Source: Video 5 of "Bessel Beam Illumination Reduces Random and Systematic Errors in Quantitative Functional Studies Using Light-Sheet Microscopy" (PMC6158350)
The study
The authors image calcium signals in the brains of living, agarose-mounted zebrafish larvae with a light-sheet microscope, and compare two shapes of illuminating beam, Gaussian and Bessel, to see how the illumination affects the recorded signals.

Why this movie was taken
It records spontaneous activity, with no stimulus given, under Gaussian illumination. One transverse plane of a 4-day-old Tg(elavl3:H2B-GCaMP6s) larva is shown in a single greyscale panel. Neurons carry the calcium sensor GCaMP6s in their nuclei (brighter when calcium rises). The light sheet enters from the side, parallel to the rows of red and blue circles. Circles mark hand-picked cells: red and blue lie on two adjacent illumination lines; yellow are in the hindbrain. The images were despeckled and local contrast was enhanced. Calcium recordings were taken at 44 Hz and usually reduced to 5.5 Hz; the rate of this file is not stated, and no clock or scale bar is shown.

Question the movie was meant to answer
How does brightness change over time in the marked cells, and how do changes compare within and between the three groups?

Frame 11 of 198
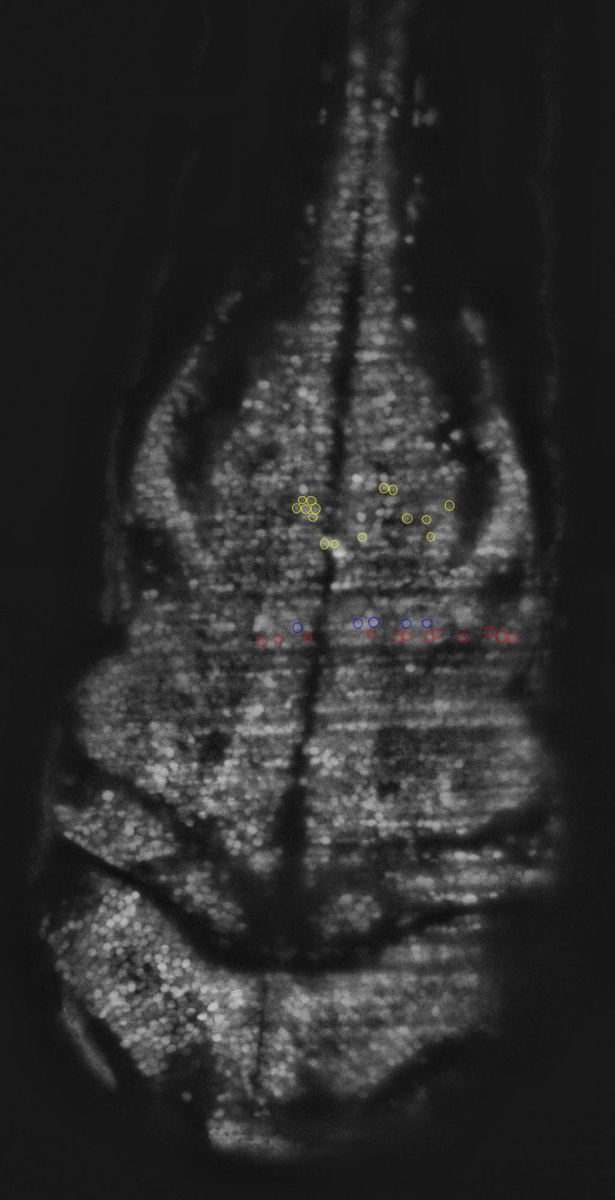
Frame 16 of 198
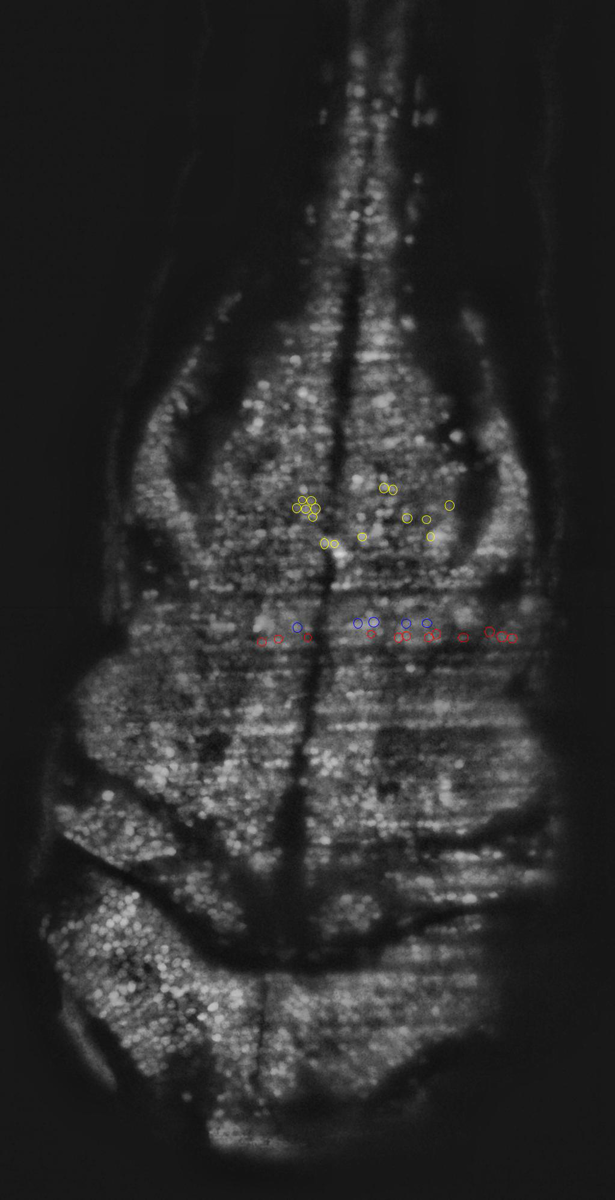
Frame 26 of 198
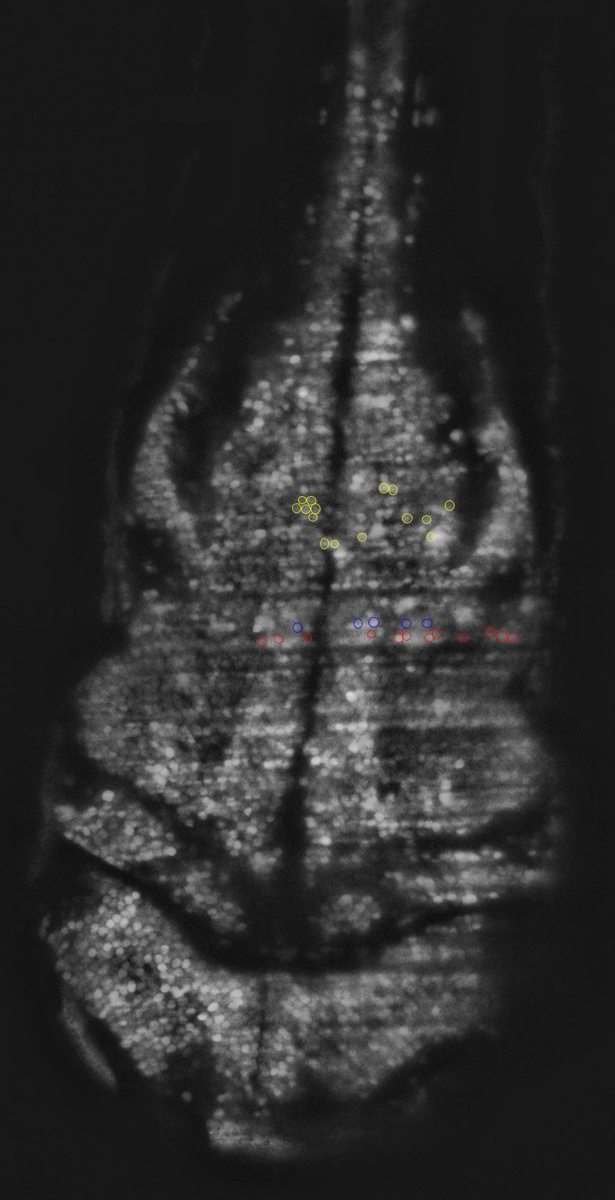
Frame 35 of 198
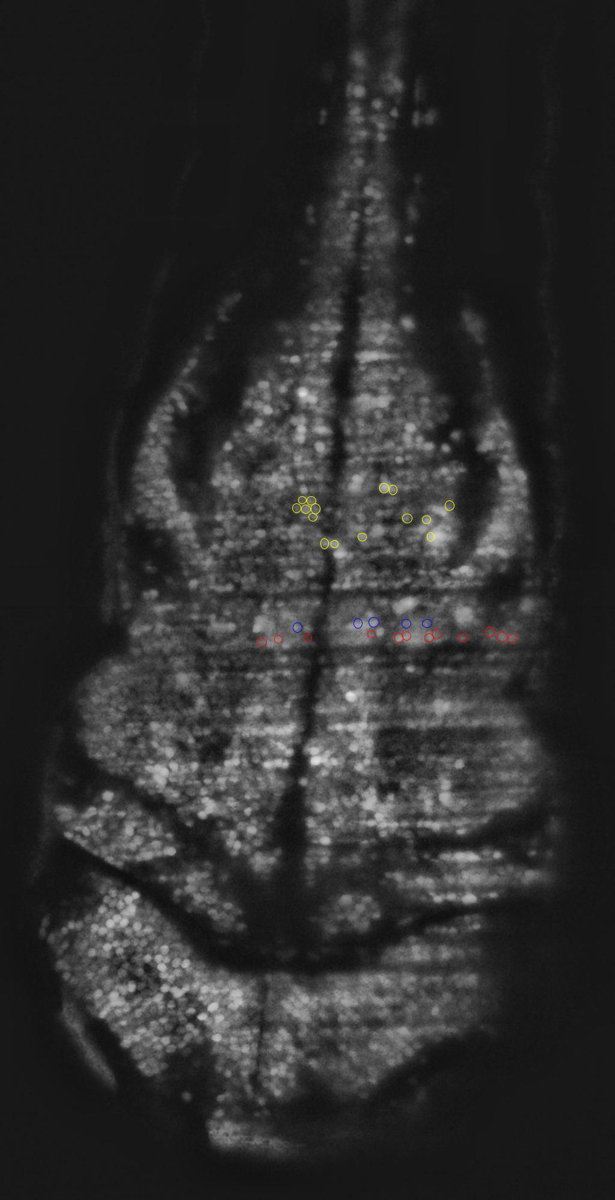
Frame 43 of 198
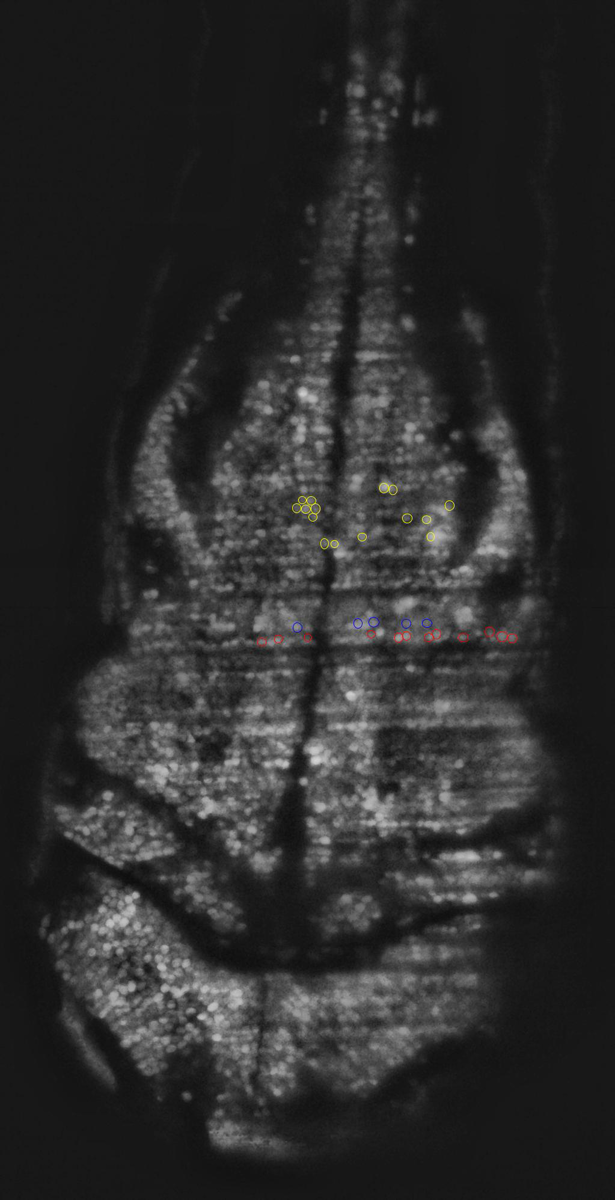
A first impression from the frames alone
The first burst peaks in the cord before the front hindbrain, so the wave appears to move toward the head. Seen: cord nuclei level off near frames 16-17, caudal and medial hindbrain nuclei peak over a broad range after that, and columns beside the midline in the front hindbrain are brightest around frames 26-35, when the cord is already dimming. Known: locomotor commands descend from brain to cord, so a peak order of cord first, front hindbrain last is not the simplest expectation. Inference: it could reflect ascending or efference-copy signals, longer firing in rostral cells, or slower nuclear calcium there. The onset ranges overlap, so direction is not proven.

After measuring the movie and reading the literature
Spinal cord peaks first; headward wave unproven
In one spontaneous burst in one larval zebrafish, most measured spinal cord cells brightened and peaked before most hindbrain cells, but early and late cells are mixed along the hindbrain and many hindbrain cells rise again when the cord does not, so a wave travelling toward the head is not shown, although a weak one is not excluded.

Direction of travel cannot be settled here: there is one large burst, in one larva, with no tail or nerve record, an unstated frame rate and contrast-enhanced images. None of the five other movies supplies an independent replicate.

What is seen is that the cord leads. By frame 20, 26 of 36 cord cells have peaked, against 21 of 85 caudal, 23 of 68 mid and 13 of 53 front medial hindbrain cells. Drift, saturation and a general brightness change do not explain it.

Is it a wave toward the head? My first test used regional averages, which start together, but an average hides late cells. Cell by cell, 28 of 36 cord cells reach a fifth of their rise by frame 9, against 36 of 85 caudal and 7 of 31 front-right cells. By this measure the hindbrain is 1.1-3.7 frames later than the cord; a noise-based onset gives smaller differences that mostly include zero. Within the hindbrain, onset shifts by 0.27 frame per 100 pixels, with an interval from -0.05 to 0.57. Artificial delays were recovered, so a strong gradient would have been found; a weak one remains possible. The caudal hindbrain, beside the cord, peaks as late as the front, and early and late cells are mixed. That fits a step between cord and hindbrain better than a moving front.

The clearest difference is in the later pulses. Near frame 26 a new rise appears in 35 of 85 caudal and 28 of 68 mid cells, but in only 2 of 36 cord cells. Fitted decay also lengthens toward the head, from 9 to 23-31 frames. I therefore favour an early-weighted cord response with added, longer-lasting hindbrain activity. Slow sensor decay alone can delay a peak in simulation, depending on assumed constants, but would not create those fresh rises. Whether the long decay reflects firing or nuclear calcium is untested, as is any link to swimming or efference copy.

The source paper analyses correlations and does not plot this timing. The kind of result is known: Dunn and colleagues report front-hindbrain signals peaking 1.5-2 s after turns while spinal-projecting cells peak at once, and suggest feedback. Ten frames would be 1.8 s if this file runs at 5.5 Hz. Medullary cells whose calcium builds through long swims are also known.

What remains open is late recruitment of some front cells, strongest on the right, where the side difference is not significant.

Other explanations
1. Headward (ascending) sequence, about 10%. For: later per-cell onsets in hindbrain, latest in front right and rostral cells; borderline positive slope. Against: caudal hindbrain next to the cord peaks as late as the front; early cells exist at every level (36/85 caudal, 8/22 front left by frame 9); noise-based onset differences mostly include zero. A delay below about one frame cannot be resolved.
2. Slower nuclear calcium or sensor decay alone, about 10% as sole cause; a likely contributor. For: cord-derived input (tau 8) passed through tau 18-25 peaks at frame 32 instead of 17 with little onset change. Against: with input tau 10, output tau 18 peaks only at 20; and hindbrain cells show fresh rises at frame 26 that only 2/36 cord cells show.
3. Efference copy, feedback or separately timed recruitment into a subset of front cells, about 15% as a contributor (overlaps the best reading). For: front right onset +3.7 [1.7-5.7] frames from cord. Against: front left vs right p=0.15, front right vs caudal right p=0.20; cells still decaying from frames 1-5 can look late.
4. Artefact as main cause, about 5%: steady reference, no drift, nuclear-shaped signal. Per-frame contrast enhancement may still bend the cord trace, which sits in dark surroundings, and smaller signals cross thresholds later.

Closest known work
Nearest: PMC4841782 (Dunn 2016; opened at passages). Front-hindbrain ARTR signals peak about 1.5-2 s after a turn, spinal-projecting vSPNs almost at once, and ARTR is slower than rhombomeres 4-6; they suggest motor feedback and caution about calcium buffering. Same: output-side cells peak earlier, front hindbrain slower. Different: there behaviour and many fish; here cord nuclei in the same plane and caudal hindbrain late as well. What is left as new is only the cord-versus-hindbrain comparison, in one burst.
PMC10545542 (Carbo-Tano 2023; opened at passages): medullary V2a calcium rises through long swims, which would make caudal hindbrain peak late; no timing against cord nuclei in what I read.
PMC6134141 (Severi 2018; opened at passages): swim-locked medial hindbrain stripe; says 5.81 Hz cannot separate onset from offset recruitment.
Search results only, not opened: PMC13541626, PMC3620503.

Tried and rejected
My earlier claim that nearly all regions start together was withdrawn: it holds for mean traces but not cell by cell. Slow decay plus common input as a sufficient cause was also withdrawn, since hindbrain cells show extra rises absent in cord cells. Peak order alone rejected as a measure of direction. Lags from frames 4-24 were unstable in the front (1 to 7 frames; control failed at one constant). Small late events: caudal lag 0.2 frame, r 0.9, but front r only 0.37 and individual front peaks scattered on both sides of the cord. Per-cell cord decay fits gave 28 frames because of the plateau, against 8.9 from the regional fit, so decay values are method-dependent. Front left-right difference not significant.

